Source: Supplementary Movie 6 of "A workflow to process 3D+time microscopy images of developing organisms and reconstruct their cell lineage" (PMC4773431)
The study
The authors build software that takes 3D time-lapse microscopy of live embryos (zebrafish, ascidian, sea urchin), detects nuclei, tracks cells and displays their lineages.

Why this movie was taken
It displays the software output for one whole sea urchin embryo (Paracentrotus lividus), not raw fluorescence. The embryo was injected with H2B-mCherry mRNA (nuclei) and eGFP-HRAS mRNA (membranes) and imaged by two-photon microscopy. Single panel, lateral view, starting at the 32-cell stage and covering cleavage up to the blastula stage. Each small cube is a detected nucleus centre; each line is that cell's path over the next time steps, so it points to the future. Colour gives cell velocity: blue 0, gray intermediate, red 3 µm/min. Printed clock 4.39 to 9.45 h post fertilization; 89 frames, which fits the 207 s time step of data set Pl1 (inferred; the caption names no data set). No scale bar. Unsure whether the tracks shown were manually corrected.

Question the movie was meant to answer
Where are the nuclei in the whole embryo over time, and how, and how fast, does each move?

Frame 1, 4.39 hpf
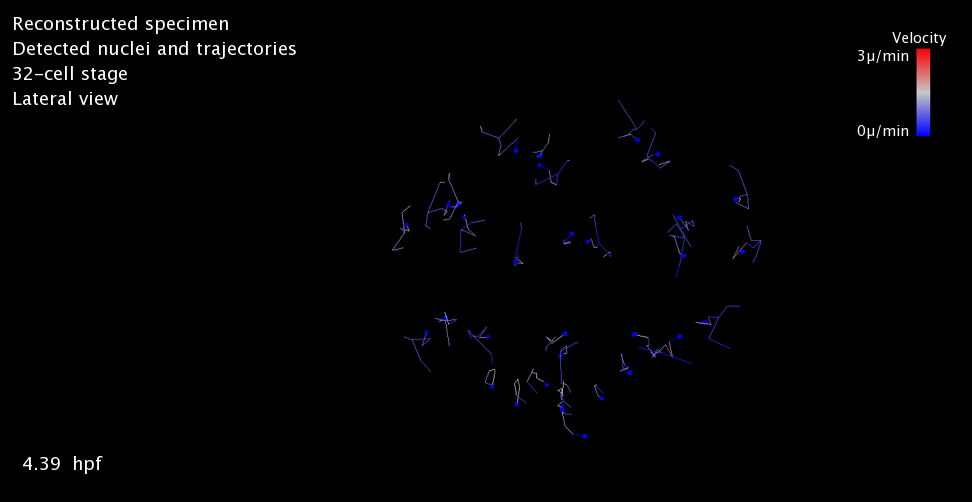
This sea urchin embryo is a ball of blastomeres cleaving without growth, so each division splits the existing cytoplasm into smaller cells. In sea urchins, maternally set polarity makes the fourth cleavage unequal, giving animal mesomeres, large vegetal macromeres and tiny micromeres at the vegetal pole; the micromeres then divide unequally again and later signal to their neighbours and form the skeleton. As cleavage proceeds, the cells form a single-layered epithelium around a fluid-filled blastocoel. H2B-mCherry marks the chromatin from which nuclei were detected, and the reconstruction asks how nuclei move and multiply as that wall forms.

The embryo is now at 32 cells, between rounds of division. About 16 mesomere nuclei occupy the animal half, eight macromere nuclei form a tier below a clear gap, and seven or eight micromere nuclei crowd at the vegetal pole; a fate-mapped recording of the same embryo places the animal pole up. Many paths soon fork, showing that these cells are about to divide. The longest fork segments, where sisters will part by several micrometres in one time step, are marked slow, so the speed scale does not seem to report chromosome separation. No path crosses the embryo, so cells are not migrating. Several vegetal-pole paths loop without a clear fork, perhaps reflecting the micromeres' slower cycle.

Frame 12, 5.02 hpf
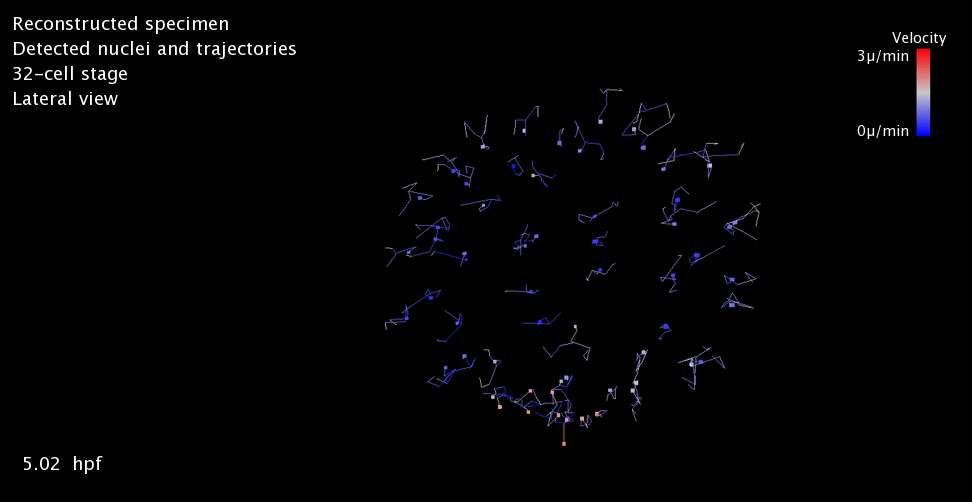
The embryo has completed its sixth cleavage: 32 nuclei have become about 60. That total fits the 60-cell stage of this species, in which the four small micromeres skip this round (PMC9664562). The nuclear shell widened by about a tenth near 4.73 h, while many cells were dividing, then returned almost to its starting width.

The animal cells divided first, many by 4.73 h; some macromeres split only between about 4.8 and 4.9 h. The front macromere sent one daughter nucleus toward the animal pole and the other vegetally, founding the veg1 and veg2 tiers. Together with vertical divisions among some animal cells above, this filled the equatorial gap with new tiers.

Most nuclei are now slow, probably in interphase, and new, often sideways forks ahead predict that many of the next spindles will lie around the embryo's circumference. Vegetal-pole nuclei move faster, at up to about 2 µm/min. This is probably the late division of the large micromeres, which follows the rest by about 20 min in this species (PMC9664562), though tracking swaps among crowded nuclei could also contribute.

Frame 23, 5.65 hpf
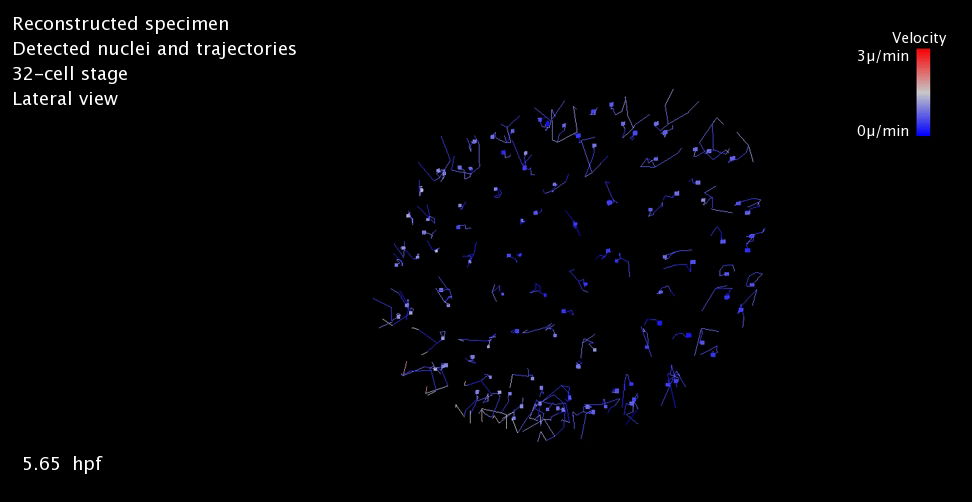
The embryo has carried out its seventh cleavage: about 60 nuclei have become roughly 105-110. This fits the 108 cells expected if animal and macromere descendants divide while the 12 micromere descendants do not, although the crowded vegetal pole prevents a check.

Division was staggered. A veg1 cell facing us split at about 5.31-5.37 h, the two large animal cells above it only around 5.42 h, and a neighbouring veg1 cell by about 5.48 h. Neighbours therefore divide at different moments even within one tier. Their spindles differ too: the front animal cells sent daughters along the animal-vegetal axis, whereas the front veg1 sisters parted sideways. Both directions lie along the surface, which adds cells to the wall rather than layers.

The nuclear shell widened by roughly an eighth by about 5.45 h, while cells were rounding and dividing, and drew most of the way back by 5.65 h. Vegetal-pole nuclei slowed by 5.25 h; elsewhere speeds peaked near 1.5-2 µm/min between 5.37 and 5.54 h, during these divisions. Most are now slow. Many rim paths next point outward, perhaps because nuclei shift apically before the next mitosis or the wall expands.

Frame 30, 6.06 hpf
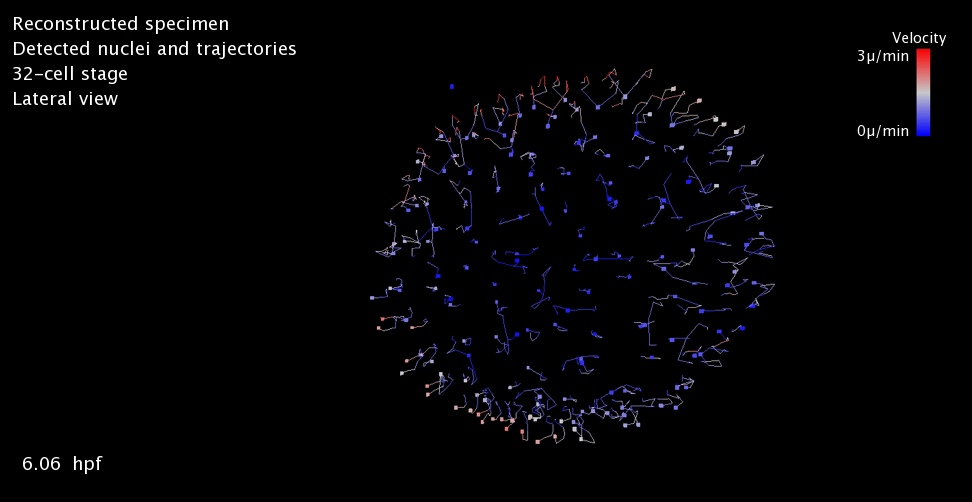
The embryo is partway through its eighth cleavage, with cells out of step. The count has risen from roughly 110 nuclei to about 165, though overlap at the vegetal pole makes this approximate. One vegetal flank leads: the fluorescence recording of the same embryo shows cells there in mitosis from about 5.9 h, while the large cells facing us are still undivided, with intact round nuclei, at 6.0 h. Many of their paths fork just ahead, so they are about to follow.

Before and during these divisions, rim nuclei moved outward on nearly all sides, widening the nuclear shell by about a tenth, so whole-embryo drift cannot explain it. Many outward paths then fork, which favours nuclei shifting apically for mitosis, as in other epithelia. The embryo's outline also widens by a few percent as cells round up and bulge, so cell shape contributes as well as nuclear position.

Speed rises locally: nuclei along the dividing vegetal flank reach about 1.5 µm/min by 5.94 h and 2 by 6.06 h, when the opposite animal flank reaches 1.5. Still faster segments lie ahead near the animal pole. The first fast patch therefore coincides with mitosis, although embryo shifts, tracking errors or averaging between neighbours could inflate the speeds.

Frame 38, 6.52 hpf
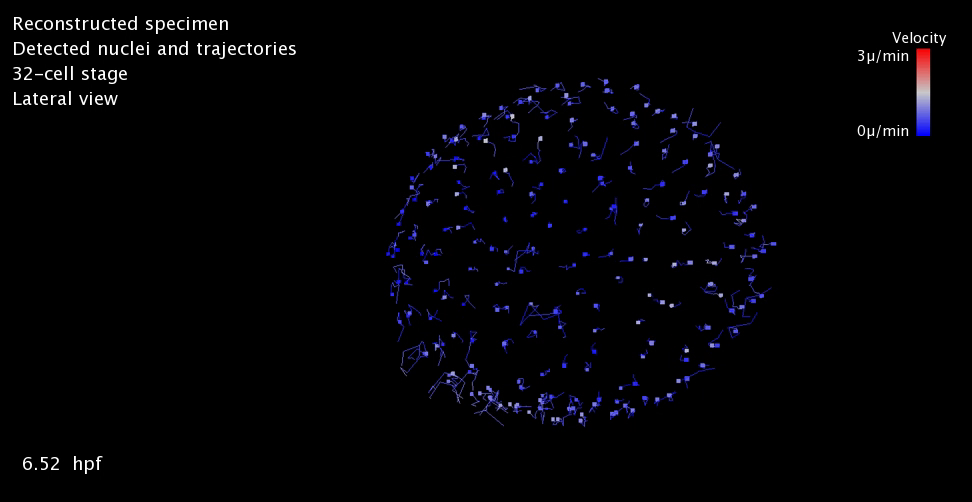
The embryo has completed its eighth cleavage and is settling into a quieter, probably interphase period: about 165 nuclei have become roughly 205, now spread more evenly, and most move below 1 µm/min. The large cells facing us, which had waited, divided almost together between about 6.1 and 6.3 h, so the count had already reached 200 by 6.29 h. A few stragglers split later, and some front forks still lie ahead.

Rim nuclei moved outward until about 6.2 h, then the nuclear shell drew in, ending about 6% shorter and 4% narrower, while the membrane outline shrank much less. This return favours nuclei rounding apically for mitosis and sinking back afterwards over blastocoel swelling.

Animal nuclei approached 3 µm/min at 6.29 h, but that whole neighbourhood sped up with less than about a micrometre of net visible shift per step. Mitoses were under way, yet separating sisters alone would not speed up every neighbour equally, so movement in depth, an embryo shift or velocity averaging may account for much of it. Branched paths at the vegetal flank suggest that the next divisions may begin there.

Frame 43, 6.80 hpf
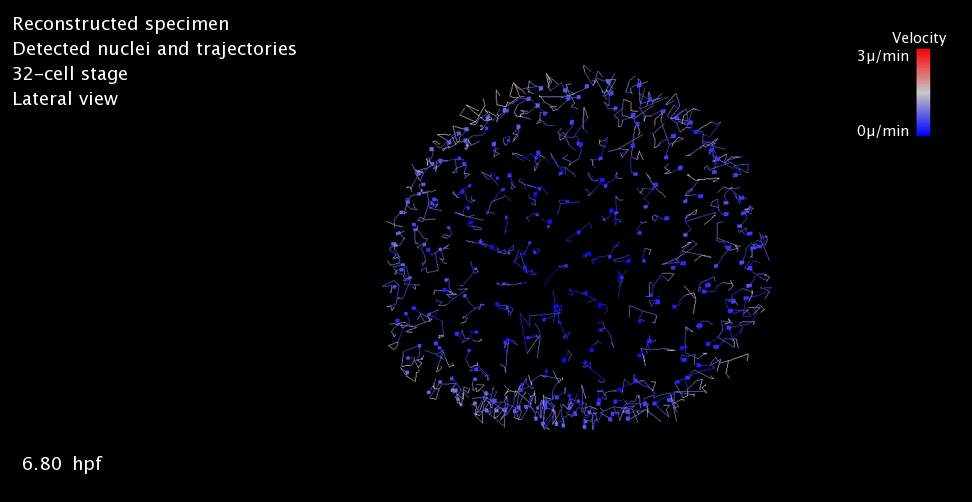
The embryo is ending the quiet interval between its eighth and ninth cleavages: the first cells of the next round are dividing at one vegetal flank and the vegetal pole. The count rises from roughly 205 to about 225, with nearly all the gain in that region, where branched paths had been building; the animal side stays constant. The same flank also led the eighth cleavage.

Elsewhere most nuclei move well below 1 µm/min, and the cells are probably still replicating DNA or preparing for mitosis. The last fast patch, on the opposite flank, slowed from about 1 µm/min by roughly 6.69 h. Those nuclei barely shifted in this view, so depth movement or velocity averaging may again explain part of their speed.

Since 6.63 h, faster, angular and often forked future paths have appeared around nearly the whole circumference, so the rest of the embryo is about to follow. Many rim paths next point outward, although the nuclear shell has hardly changed size, consistent with another apical shift before division. Several paths facing us remain slow, suggesting that those cells may divide later.

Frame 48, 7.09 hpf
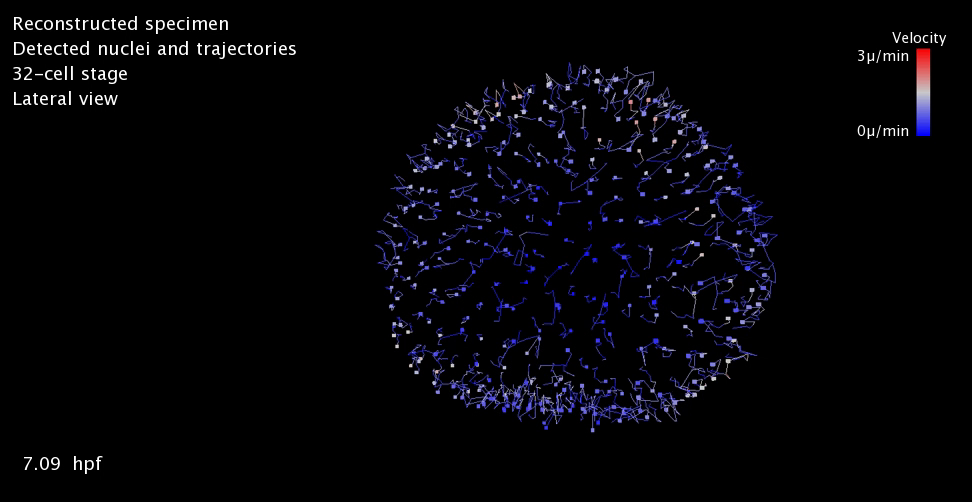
The embryo is well into its ninth cleavage. From roughly 225 nuclei it has reached about 310, though crowding at the vegetal pole makes this approximate. The nuclear shell widened by only about 4%, so the added cells are packing more closely into the same wall, and any apical shift before division is weaker than last time.

Activity again came in patches. Nuclei on one vegetal flank sped up first, reaching about 1.5 µm/min around 6.92-6.98 h, as cells there rounded up in mitosis, and then began to slow. By 7.03-7.09 h the fastest nuclei lay near the animal pole, at 1.5-2 µm/min, and along the opposite flank. The eighth cleavage showed a similar order, so this flank probably keeps a head start from round to round. A study of five embryos of this species found no correlation between a cell's cycle length and its mother's, and could explain the spread of divisions by accumulated variation without a mitotic gradient (PMC5133568). The head start may thus be inherited timing rather than an inherited faster cycle. Embryo shifts or velocity averaging could still contribute to the speeds.

Many cells facing us stay slow, and some of their forks still lie ahead, so this cleavage is unfinished and those cells probably divide last.

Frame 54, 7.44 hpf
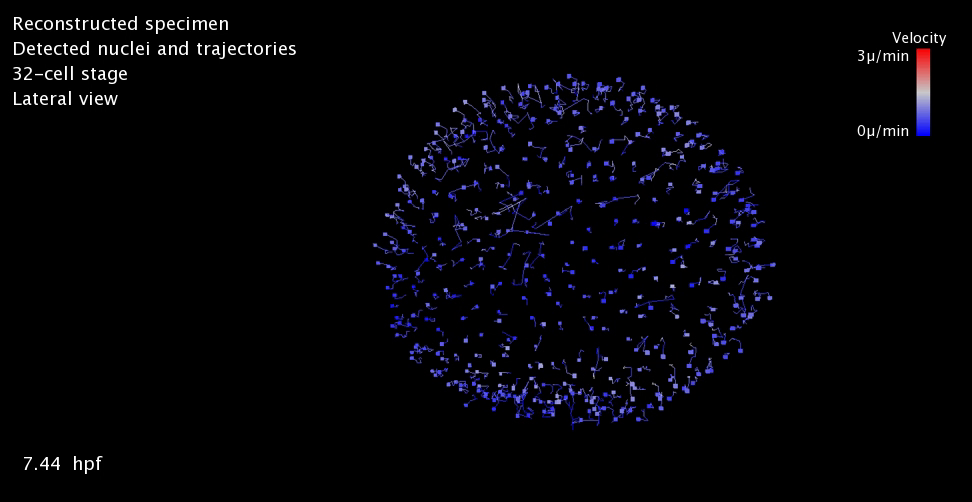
The embryo has nearly completed its ninth cleavage. About 310 nuclei have become roughly 375, more evenly spaced within nearly the same outline. Cells facing us come last, as expected: pairs form there from about 7.26-7.32 h, and the fluorescence recording of the same embryo still shows several front cells at metaphase or anaphase around 7.4 h.

The later-moving vegetal flank reached about 1.5 µm/min at 7.15 h, then slowed. Animal nuclei rose slightly until about 7.32 h, then drew in by 7.44 h. Their brief faster movement, of 1-1.5 µm/min at 7.32-7.38 h, therefore probably includes nuclei sinking back after apical mitosis, although drift could contribute. These later bursts make a simple vegetal-flank-to-animal timing order less secure.

Most nuclei now move below 1 µm/min, and outside the front patch their future paths are shorter with few forks, so no new synchronous cleavage is imminent. This fits the lengthening cycles measured in this species (PMC5133568). A few long, crossing front paths may be tracking errors.

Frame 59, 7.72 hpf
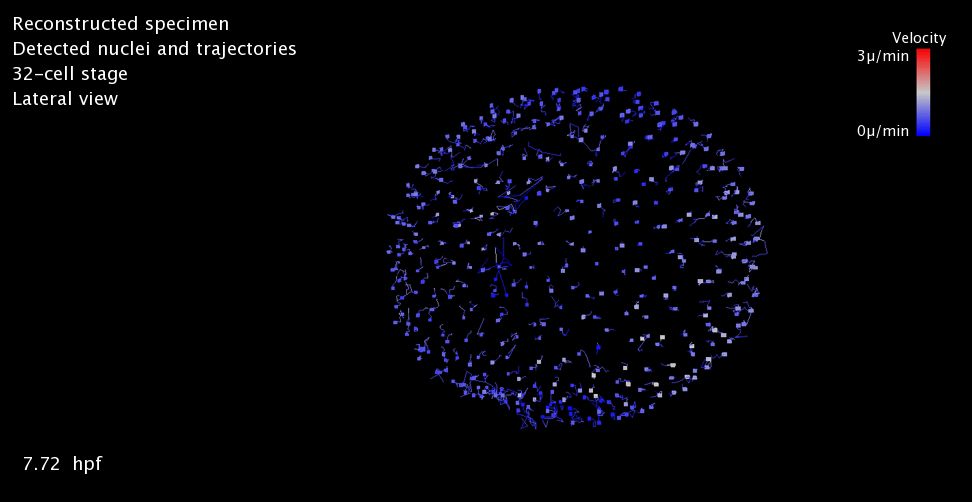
The embryo finishes its ninth cleavage and enters a pause between divisions. The last dividing cells are a patch facing us: the fluorescence recording of the same embryo shows several at metaphase or anaphase up to about 7.6 h and only isolated mitoses after that. The count stays near 375 nuclei, and by 7.72 h most future paths are short and unforked, supporting a lengthened interphase.

The nuclear shell drew in again, by about 3% across and slightly less from animal to vegetal, with both flanks and the animal rim moving inward. Drift alone cannot explain this. It repeats the contraction after the eighth cleavage, so nuclei are probably sinking back from the apical surface as their cells leave mitosis; a slight loss of blastocoel volume could look similar.

Speed passed between regions: animal nuclei reached about 1-1.3 µm/min at 7.55-7.61 h, the neighbouring flank followed, and by 7.72 h the opposite vegetal flank was fastest while animal nuclei had slowed. The last mitoses do not follow this sequence, so these patches are unlikely to be anaphase. Their visible displacement is small for that speed, so depth movement or averaging may contribute. Crowded vegetal-pole nuclei stay slow.

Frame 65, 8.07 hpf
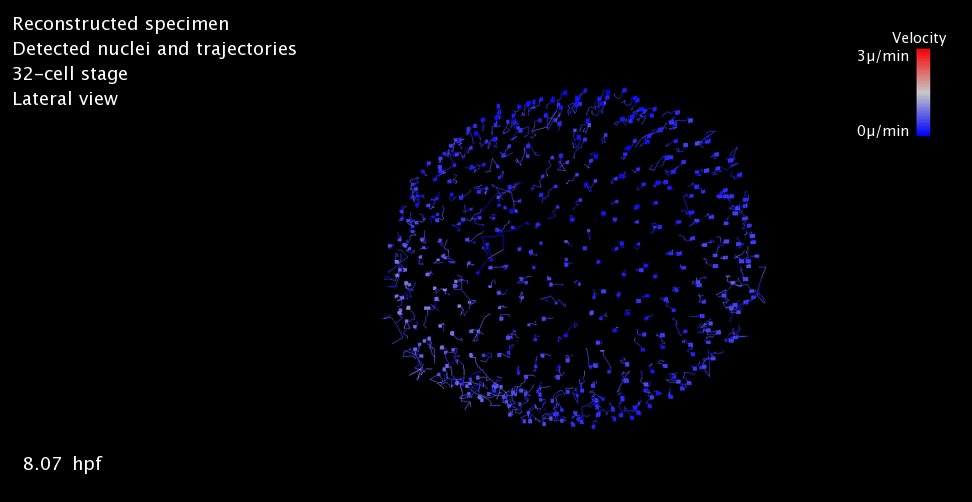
The embryo stays in its long pause between the ninth and tenth cleavages. The count remains near 380-390 nuclei, no wave of close new pairs appears, and the nuclear shell keeps nearly the same size, so the inward settling seen earlier has largely ended. Most cells are probably in interphase, copying DNA in a wall that is already evenly packed; the fluorescence recording of the same embryo shows only one or two late mitoses among animal cells facing us.

The vegetal flank that was fastest stayed at about 1 µm/min until about 7.84 h, when many other nuclei also sped up slightly. By 7.90 h almost all had slowed together, well below 1 µm/min. Cells out of step in their cycles would be unlikely to do this at once, so a small embryo shift or velocity averaging probably explains part of it. The few faster front nuclei lie among crossing paths and may be mistracked.

From 8.01 h the opposite vegetal flank rises to about 1 µm/min, with longer, often outward paths ahead. An apical shift before the next mitosis may be starting there, but few clear forks confirm it yet.

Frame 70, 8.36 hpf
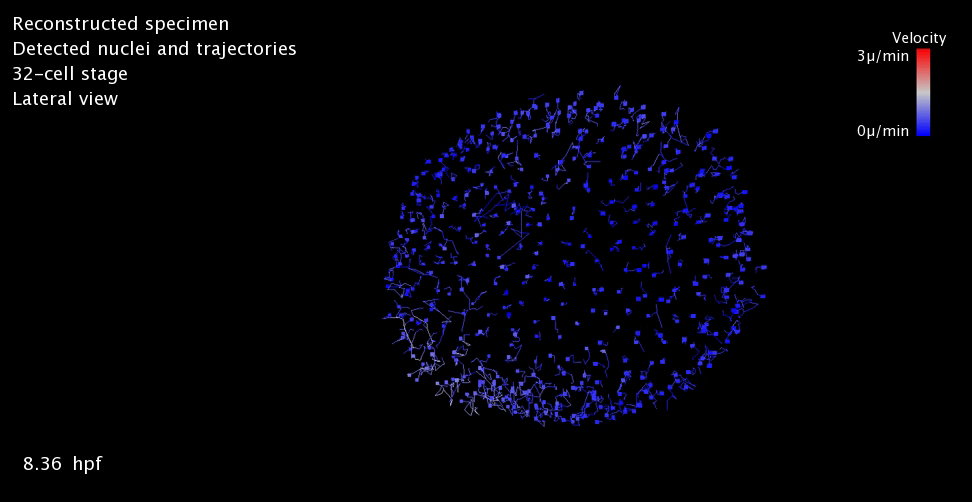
The embryo is ending its pause between the ninth and tenth cleavages at one vegetal flank, while the rest waits. Its count holds at roughly 390-395 nuclei and no wave of close new pairs appears. Most nuclei move well below 1 µm/min, so interphase remains the likeliest state for them. The pause since about 7.5 h is clearly longer than the earlier ones, as expected from the lengthening cycles measured in this species (PMC5133568). The nuclear shell shortened by about 3% from animal to vegetal pole by 8.18 h but kept its width.

The vegetal flank that had sped up slowed somewhat by 8.18 h without a clear burst of division. Its rim nuclei moved outward only a few micrometres at most. The opposite flank then rose briefly to about 1 µm/min at 8.24 h and faded by 8.36 h, too short-lived to show mitosis.

Longer, angular paths now lie ahead around the first flank and vegetal pole, and some animal paths fork. The fluorescence recording of the same embryo shows the first condensed chromosomes and bulging cells on that first flank at about 8.3-8.36 h, mainly among veg1 descendants, so the tenth cleavage is starting there: the flank that also led the eighth and ninth.

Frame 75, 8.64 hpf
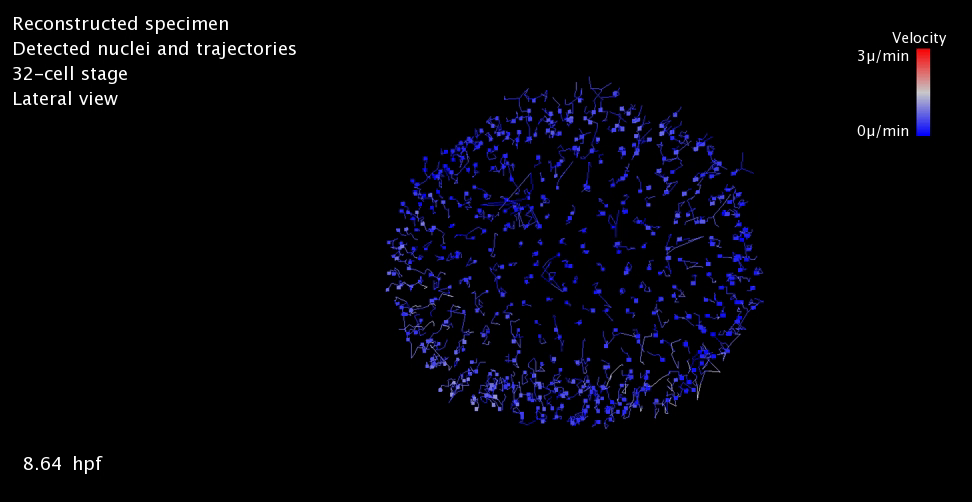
The embryo has begun its tenth cleavage unevenly: one vegetal flank is dividing while most cells facing us remain quiet, probably still in interphase. Nuclei on that flank carried out the faster movement their paths had predicted, reaching about 1-1.2 µm/min at 8.47-8.53 h before slowing. Crowding hides clear sister pairs here, but the fluorescence recording of the same embryo shows a cluster of cells there with condensed chromosomes, and fate-mapped tracks place the dividing cells mainly in the veg1 tier. Only a few cells are involved, so the total has risen little, to about 410. Turning, short-range movements there do not suggest directed migration.

Animal nuclei sped up together to about 1 µm/min at 8.47 h, then rim nuclei sat a few micrometres farther inward. With no division wave preceding it, this is less likely to be post-mitotic sinking; a small embryo shift or local wall flattening fits better. Outward, forked paths now lead from the animal rim, and faster ones from the opposite vegetal flank, so divisions with an apical shift may follow there.

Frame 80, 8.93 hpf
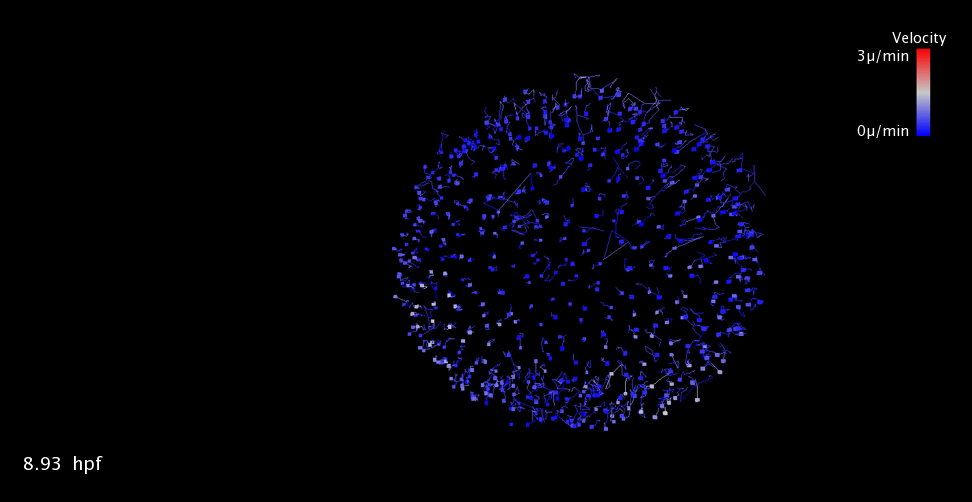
The embryo continues its tenth cleavage patchily, with activity now on both vegetal flanks. The first flank slowed by 8.70 h, then sped up again from about 8.82 h to roughly 1.2 µm/min. This second burst lies slightly nearer the equator than the first, so neighbouring cells may be entering mitosis in turn; a repeat in the same cells would come too soon for another division. Nuclei on the opposite flank carried out their predicted movement, also reaching about 1.2 µm/min by 8.87-8.93 h.

The crowded vegetal pole between them stays slower, which argues against a simple whole-embryo shift, although rotation or velocity averaging could contribute. The count has climbed from about 410 to about 445. The fluorescence recording of the same embryo shows single cells in anaphase scattered over the flanks and the side facing us, so division is proceeding cell by cell rather than as a wave.

Most cells facing us stay slow and evenly spaced. Animal rim nuclei have begun moving outward, by about 3 µm since 8.70 h, and several forks still lie ahead there, so an apical shift before division may be starting.

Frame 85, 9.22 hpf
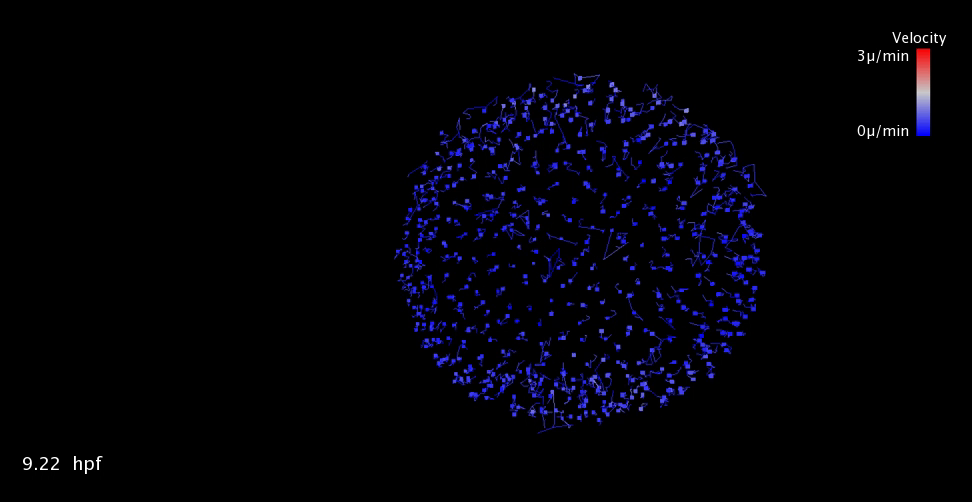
The embryo's activity has passed from its vegetal flanks to the animal pole and then faded, leaving most cells slow again. Both flanks fell below about 1 µm/min by 9.05 h. On the later-active one, the fastest nuclei moved inward and toward the animal pole by several micrometres, as if sinking from the apical surface, but I see no clear burst of sister pairs before it.

Animal rim nuclei meanwhile kept moving outward by a few micrometres until about 9.1 h, as their paths predicted, neared 1 µm/min at 9.10-9.16 h, and were slowing and edging back inward by 9.22 h. This fits an apical shift with some mitoses. A small drift toward the animal pole would look similar, although cells facing us barely moved.

The count is about 460, so only a minority of cells appear to have divided since the ninth cleavage, and the tenth remains patchy. Few forks lie ahead in most regions, so no general wave of division is imminent.

